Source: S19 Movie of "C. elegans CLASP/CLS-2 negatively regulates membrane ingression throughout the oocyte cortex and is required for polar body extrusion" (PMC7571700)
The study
The authors film live C. elegans oocytes in meiosis I, in controls and in animals lacking one of three proteins needed for spindle assembly (CLS-2, KLP-18 or MEI-1), and ask how the meiotic spindle relates to the contractile ring and to polar body extrusion.

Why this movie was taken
It is the control for the anillin series; a matching movie shows a cls-2 mutant. The oocyte was cut out of the adult worm (ex utero). mNeonGreen::ANI-1 (green) marks anillin, a cytoskeletal scaffolding protein; mCherry::H2B (magenta) marks histone, so chromosomes. Left panel: both channels overlaid; right panel: apparently the green channel alone (panels unlabelled). Spinning disk confocal z-stacks (1 µm steps) were projected in 3D and rotated to look down on the site where the contractile ring is studied. The methods give one stack every 10 s; 33 frames, played at 5 per second. No clock or scale bar is seen in the two frames checked.

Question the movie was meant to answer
Where is anillin during meiosis I in a control oocyte, and how does its arrangement change over time relative to the chromosomes?

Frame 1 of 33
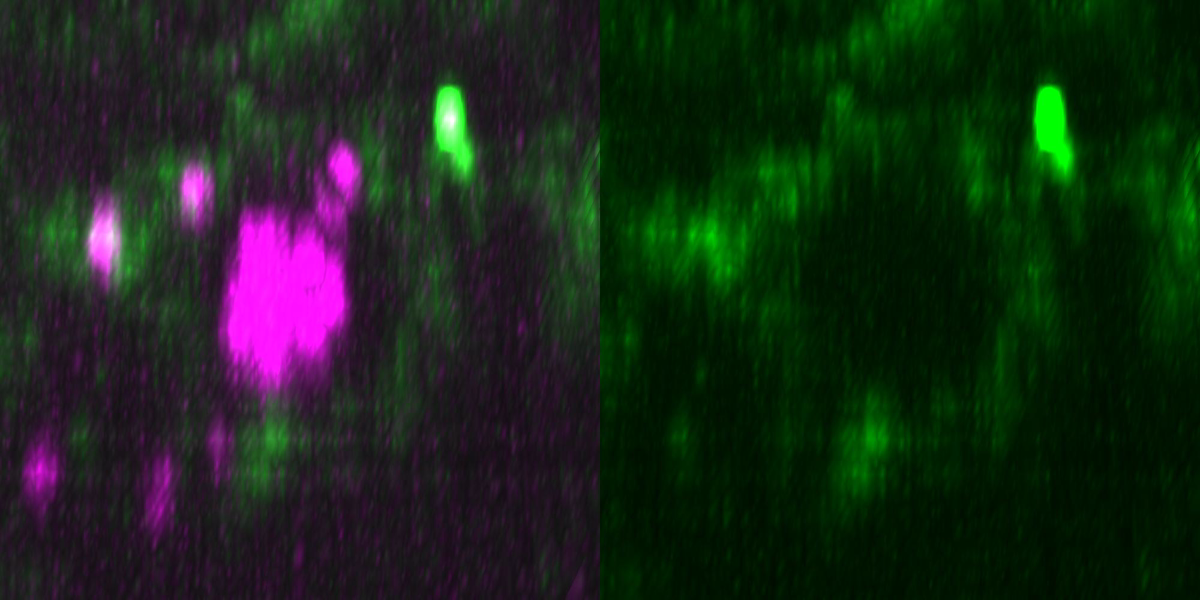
A C. elegans oocyte in meiosis I has to discard half of its homologous chromosomes into a tiny polar body. Its spindle, built without centrosomes, sits end-on against the cortex. Work in this oocyte shows that, around anaphase, RhoA signalling drives actomyosin contraction across the cortex, and a ring assembles over the spindle. The ring then moves inward past the outer chromosome set and closes between the two sets. Anillin binds actin, myosin and septins, and earlier work found it is needed to reshape the ring into a tube. This control asks where anillin gathers relative to the chromosomes, and in what order.

At this point the cortex has not built a continuous ring. mNeonGreen::ANI-1 lies in faint, uneven patches that loosely surround the H2B-marked chromosomes, leaving an anillin-poor zone over and around them. This probably means that cortical anillin is being recruited around the spindle but is not yet compacted. The chromosomes form one lobed mass, but looking down onto the cortex could stack two separating sets, so anaphase cannot be judged from this frame. The intense anillin body off to one side, which also carries some H2B signal, and the small scattered H2B spots are of uncertain origin; I would not count them as ring or spindle.

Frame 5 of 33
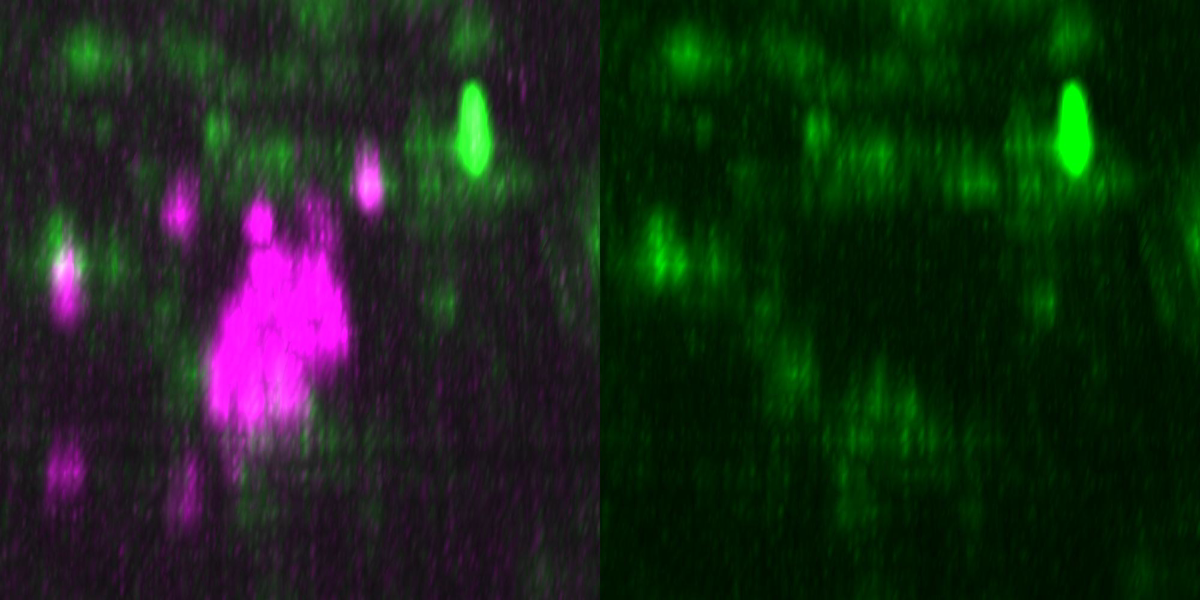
The cortex is still rearranging its anillin without making a closed ring. Over about 40 s at the stated rate, mNeonGreen::ANI-1 patches become more distinct along one side of the chromosomes and along the flank diagonally opposite, while the remaining flank fades to isolated spots. The result is broken arcs around a persistent anillin-poor zone that has not clearly narrowed. Patches that appear and fade within 10–20 s suggest dynamic recruitment, probably to RhoA-activated actomyosin, though cortical flow could also carry anillin between sites.

Meanwhile the H2B mass gradually lengthens obliquely. This could be early anaphase separation viewed at an angle, but spindle tilt or movement would look similar, and no clear gap divides two sets. The small round lobe that emerges at one end matches the scattered H2B spots in size and hardly moves while the mass shifts away from it, so it is probably one of those spots seen in projection, not a separating chromosome. At the opposite end the chromosomes now reach the anillin patches and overlap them in projection, which does not show that anillin binds chromosomes.

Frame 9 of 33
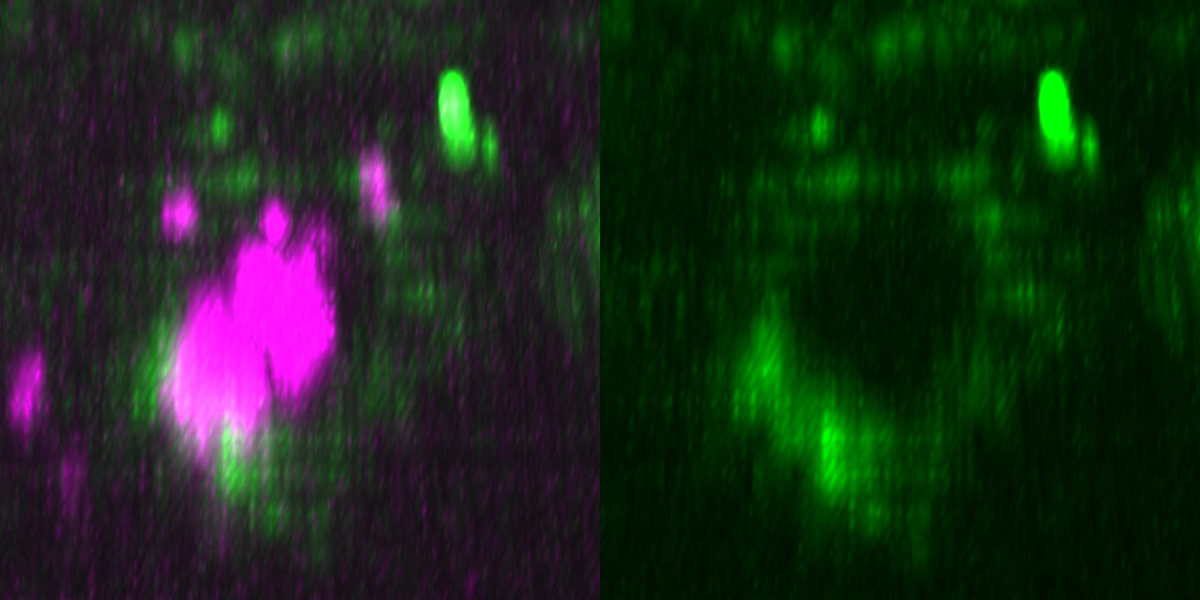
The oocyte now appears to be in anaphase I while its cortex joins anillin patches into a ring. A cleft opens in the H2B mass about 20 s into the interval and deepens, resolving two lobes that still touch or overlap in this view. This strengthens the earlier suggestion that homologous sets are separating along a tilted spindle axis, although spindle rotation could add to the apparent separation.

Over the same period, two mNeonGreen::ANI-1 patches brighten and merge into an arc beside one set, while fainter anillin fills in along the opposite flank. A lopsided, nearly continuous ring now outlines a rounder anillin-poor zone. One set lies within that opening in projection and the other overlaps the bright arc; without depth, I cannot say which is cortical. Anillin spots outside the ring fade, as expected if cortical flow or local RhoA-dependent recruitment concentrates anillin there. The ring is assembling, but it has not clearly begun sustained constriction.

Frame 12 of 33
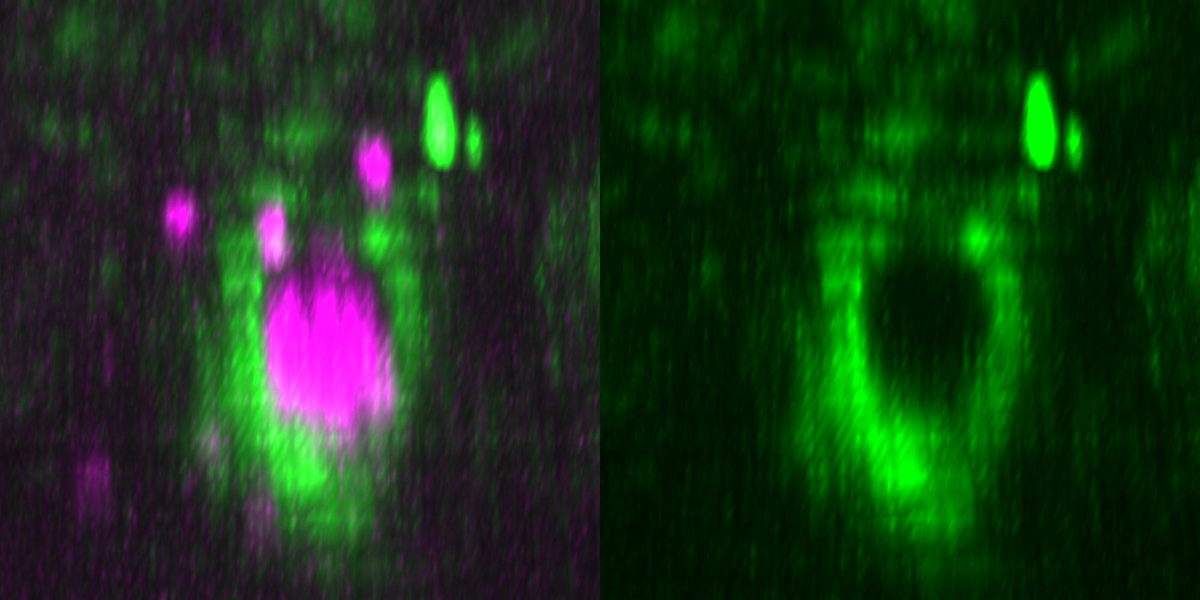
The cortical ring has closed into a continuous band and begun to narrow. Over about 30 s, mNeonGreen::ANI-1 fills the weak flank, thickens the bright arc, and forms a lopsided but complete rim. The anillin-poor opening loses about a third of its width, then shortens in the last 10 s into a rounder hole. Brightening during narrowing fits both compaction of existing anillin and continued recruitment, probably by RhoA-activated actomyosin; intensity alone cannot separate them. The heavier arc suggests uneven assembly, although viewing angle may exaggerate it.

The two H2B lobes merge in projection, and the mass becomes compact and centred in the ring, mostly within the last 10 s. Separating sets would not normally rejoin, so the spindle has probably swung closer to end-on, stacking one set above the other. The merger therefore does not argue against the earlier reading of anaphase: the cleft was probably a more side-on view of two sets that are now superimposed. Such alignment would bring the spindle axis through the opening, as polar body extrusion requires, but this view cannot show whether the outer set has passed the ring.

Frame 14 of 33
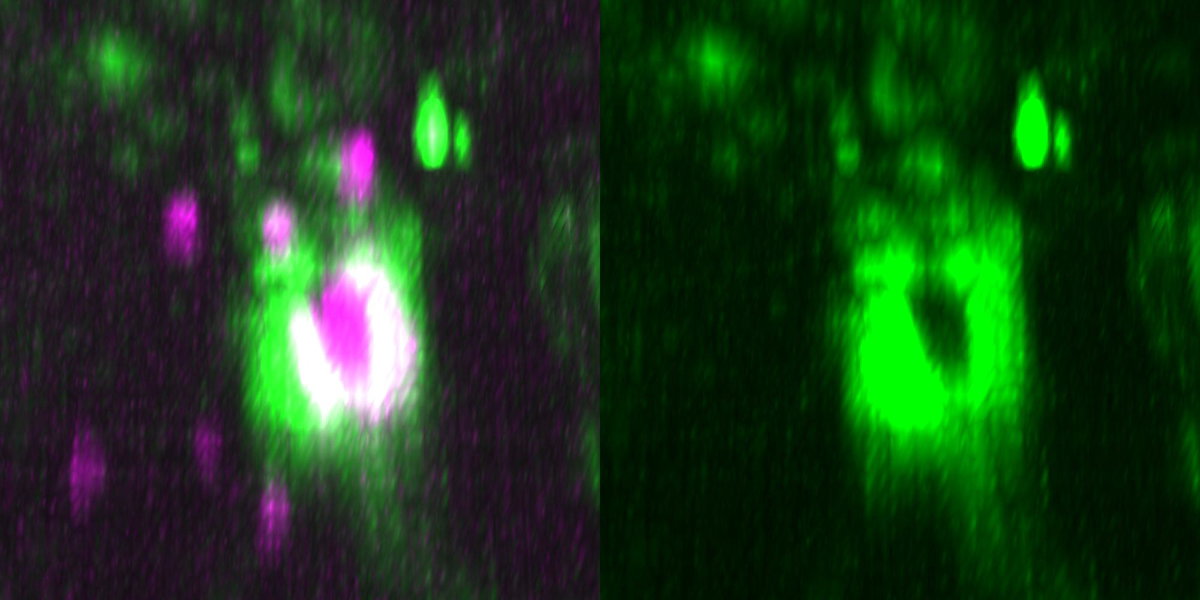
The anillin ring is now constricting quickly. In about 20 s, its opening falls to roughly half its former width and length, confirming that the earlier narrowing was real. mNeonGreen::ANI-1 brightens strongly, first in the heavy arc and then on the opposite flank, while the ring's long outer extent also shortens. Contraction is therefore probably packing existing anillin together, perhaps with continued recruitment; signal saturation makes the rim look thicker and hides the balance between them.

Closure is lopsided: the heavy arc advances furthest, leaving a slanted, wedge-shaped gap near the opposite flank. In the C. elegans zygote, anillin and septins promote such asymmetric furrowing, and similar mechanics may act here, although tilt could contribute.

The H2B mass stays compact but is now wider than the opening, so the rim overlaps its edges. At least some chromatin must therefore lie at a different depth from the ring. This fits a ring moving between the separated sets, but also one still above both.

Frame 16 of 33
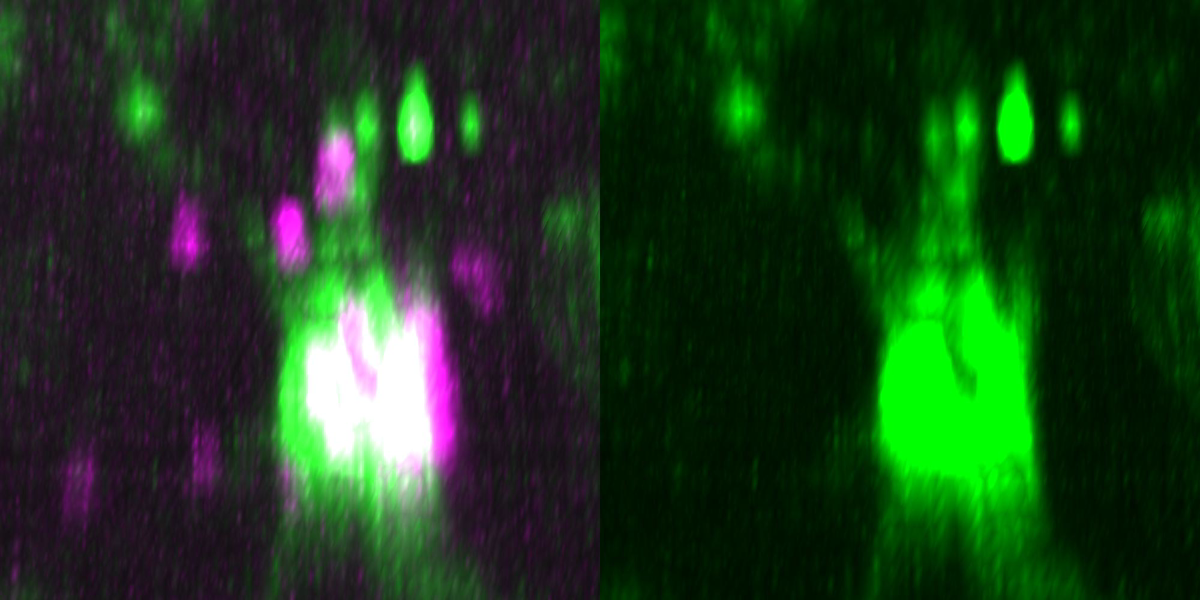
The anillin ring has nearly shut, leaving a thin, slanted slit instead of a hole. Most of the loss occurs in the first 10 s, when the heavy arc and the opposite flank almost meet at one end; over the next 10 s the remainder narrows into the slit. The ring's outer width shrinks far less than its opening, so the rims are coming together as a broad anillin mass, though saturated mNeonGreen::ANI-1 may hide a gap. Closure in projection does not prove that membrane has sealed.

The ring also shifts by about a quarter of its length relative to nearby spots, which barely move. This could be inward movement seen obliquely, as expected if the ring descends past the outer chromosomes, but sideways drift is possible.

The H2B mass widens into two lobes on either side of the slit, one protruding beyond the anillin. This again favours separated sets along a tilted axis, so they may not have stayed stacked end-on. Which set is outermost, and whether the ring lies between them, remains unresolved.

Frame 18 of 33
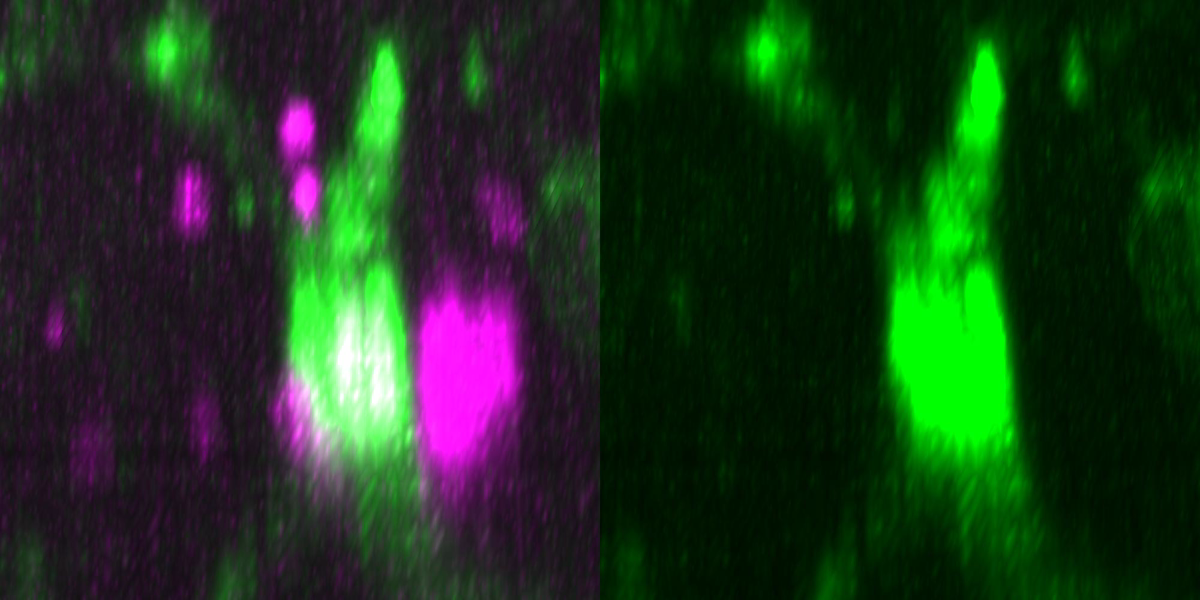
The two chromosome sets are now clearly apart, so this oocyte is in anaphase I. Over about 20 s, one H2B-marked set slides out sideways from under the anillin until a thin dark gap separates them. The other set stays beneath or within the anillin, fainter, with a little H2B showing at its far edge. The ring's position barely changes sideways, so whole-oocyte drift cannot explain this separation. Spindle elongation probably contributes, perhaps with tilting.

The ring meanwhile finishes closing in projection: its slit shrinks to a pinhole with H2B visible through it, then to a seam, and the anillin mass narrows by about a quarter. One set clear of the anillin and one overlapping it fits a ring closing between them, seen obliquely, but does not show which set will enter the polar body, or that membrane has sealed.

Separate anillin patches near the ring also join into a streak leading to it, whose outer end overlaps the bright, H2B-positive body present since the start. The inner part is probably a cortical fold or flow toward the ring: shallow ingressions accompany polar body extrusion in these oocytes (PMC10569601).

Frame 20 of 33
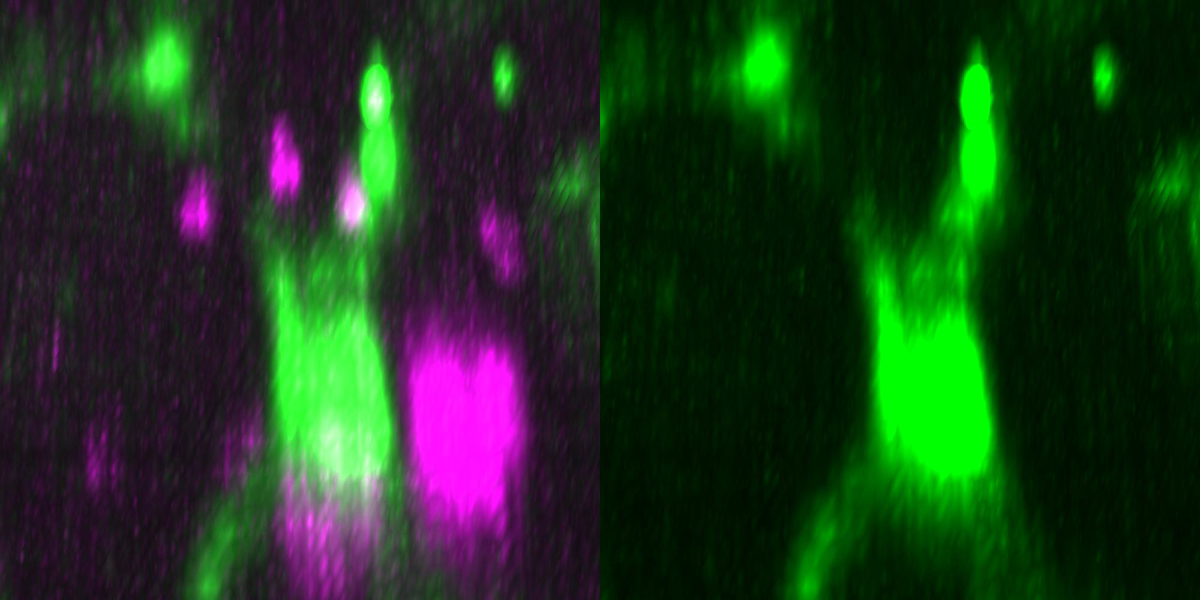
The ring has stopped narrowing in projection and is consolidating into a solid anillin mass. Over about 20 s, mNeonGreen::ANI-1 fills the last seam and notch, while the mass keeps nearly the same width. Earlier work found that anillin helps reshape this ring into a tube, but saturation and the viewing angle hide any lumen here.

The exposed H2B set stays compact, and the dark gap between it and the anillin at least doubles, though it remains narrow beside the mass. The other set loses its strong overlap with the mass, and faint H2B now emerges at one end of it. This chromatin is probably shifting in depth or along the ring, since chromosome loss is unlikely. Both sets and the ring also move the same way, further than most nearby spots, suggesting that the division site is moving or tilting as a unit.

The adjoining anillin streak shows a constriction between the bright, H2B-positive body at its outer end and the strand that reaches the ring, so these are probably two structures overlapping in projection. A separate strand brightens at the ring's opposite end. The two strands may be cortical folds leading into the division site. Polar body sealing remains unproven.

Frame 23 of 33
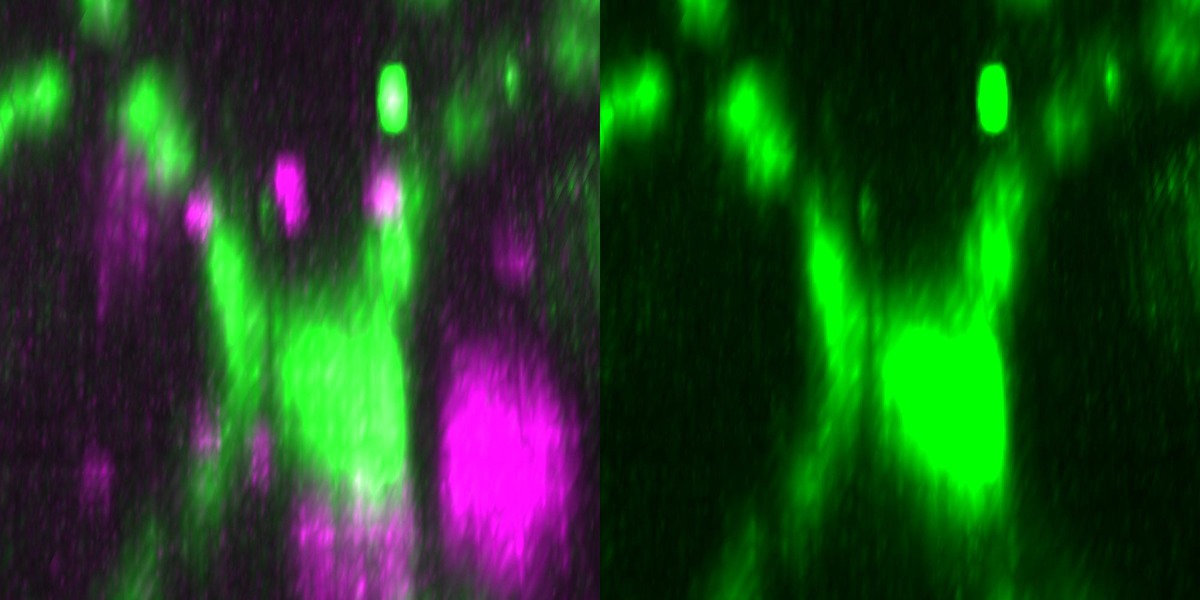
Anillin strands gather around the division site while the exposed chromosome set moves farther from it. Over about 30 s, mNeonGreen::ANI-1 outside the core rises by about 40%: a rod brightens along the core's far flank and lines up with the strand from the ring's end, and beaded strands from the surrounding cortex converge on the site. At the end only faint signal and a narrow dark gap lie between rod and core. The core rounds but does not shrink, so narrowing has stopped in projection. The strands are probably cortex drawn into the furrow and seen edge-on, with the core as the closed ring or tube: in another control oocyte of this study, anillin strands likewise connect the closing ring to the cortex. This loading of the surrounding cortex suggests that it stays contractile after the ring closes. Sealing and a lumen remain unseen.

The dark gap beside the exposed H2B set nearly doubles, while the fainter set stays at the core's end. Spindle elongation or tilting could do this.

The small anillin body that carries H2B now stands alone, whereas the strand beside it stays linked to the core, which supports reading them as two separate structures.

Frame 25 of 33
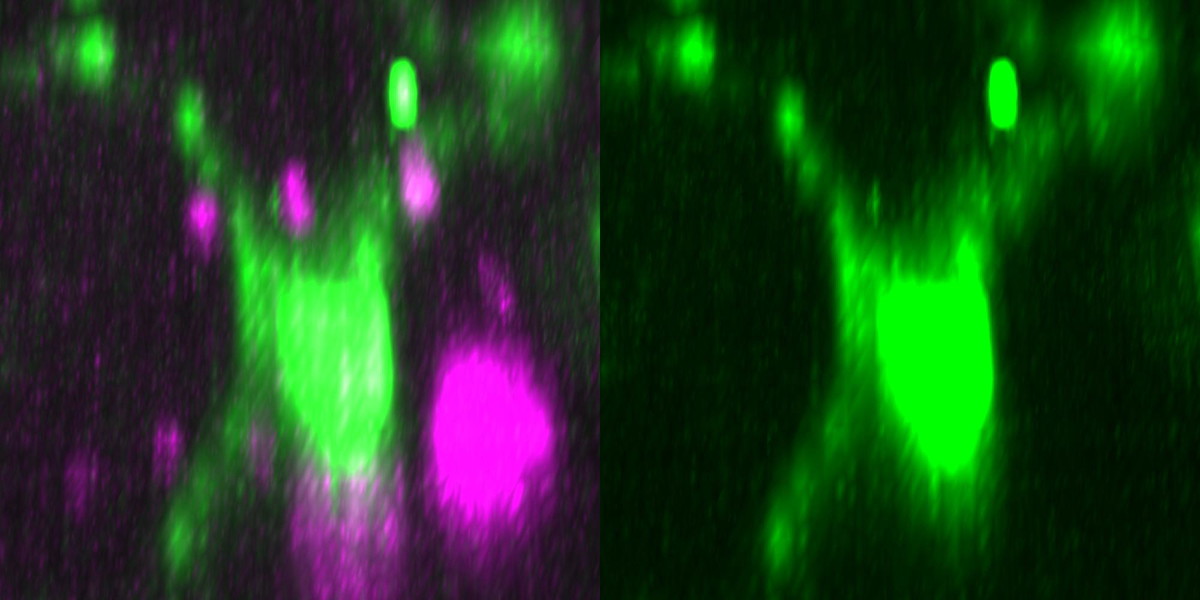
The division site is compacting into one elongated anillin body, and the chromosome sets have paused in their separation. Over the first 10 s the surrounding mNeonGreen::ANI-1 strands reach their brightest and widest spread, forming a cross centred on the core, and signal fills the dark gap between the core and the rod beside it. In the next 10 s the anillin withdraws into a slightly narrower, longer core that tapers toward the fainter H2B set. This shape fits remodelling of the closed ring into a tube, but rotation could also lengthen the core, and saturation still hides any lumen. The rod lies against the core as a neighbouring fold or strand.

The strands then dim, by about a fifth in total, and the one from the ring's end shortens to a stub. Anillin may be moving into the core or leaving the cortex as contractility declines, though tilt could dim them too.

The exposed set becomes rounder and keeps its distance as it shifts together with the core, toward small H2B spots that move little. This supports the site moving or tilting as a unit. Sealing remains unproven.

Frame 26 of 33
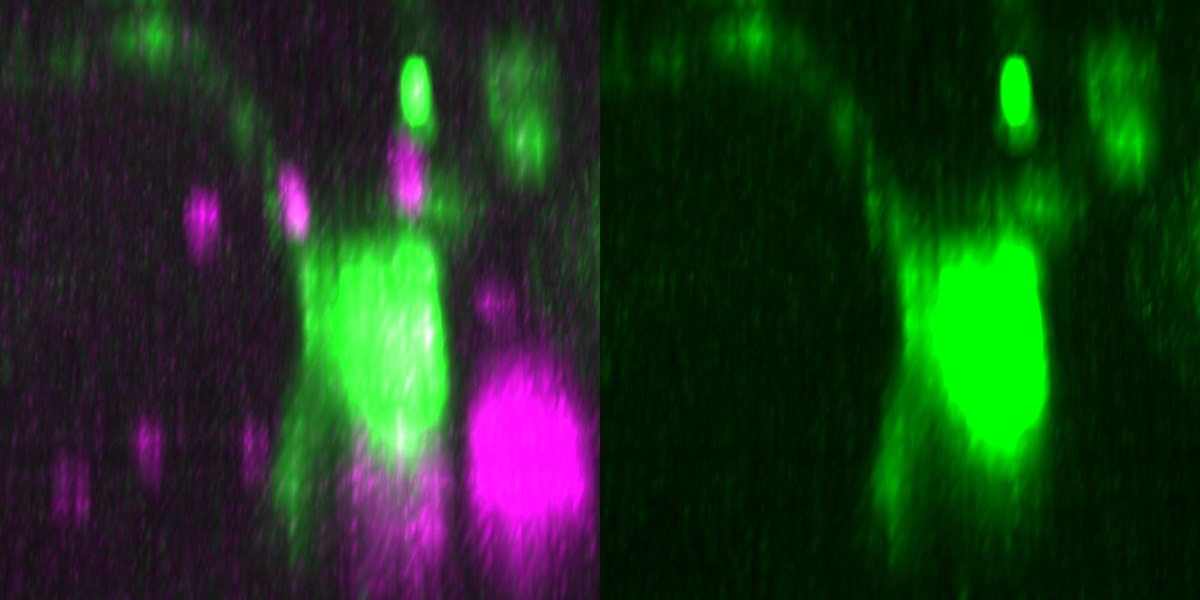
The division site is still moving, but no longer as a rigid unit. In about 10 s the anillin core shifts sideways by nearly half its width, carrying the fainter H2B set at its tapered end. The exposed set moves the same way but less, so the dark gap beside it narrows by about a quarter. Most small H2B spots hardly move, which rules out simple drift of the whole field. Chromosome sets are unlikely to be re-approaching in anaphase. The site is probably tilting, so my earlier reading of this gap as possible spindle elongation is weaker.

The mNeonGreen::ANI-1 strands on the core's far flank move with it, and the one leading toward the fainter set swings in closer as they dim. This suggests folds or cortex mechanically attached to the division site, though tilt could also make them converge. The core's size is almost unchanged, so there is no sign of further constriction, and sealing remains unproven.

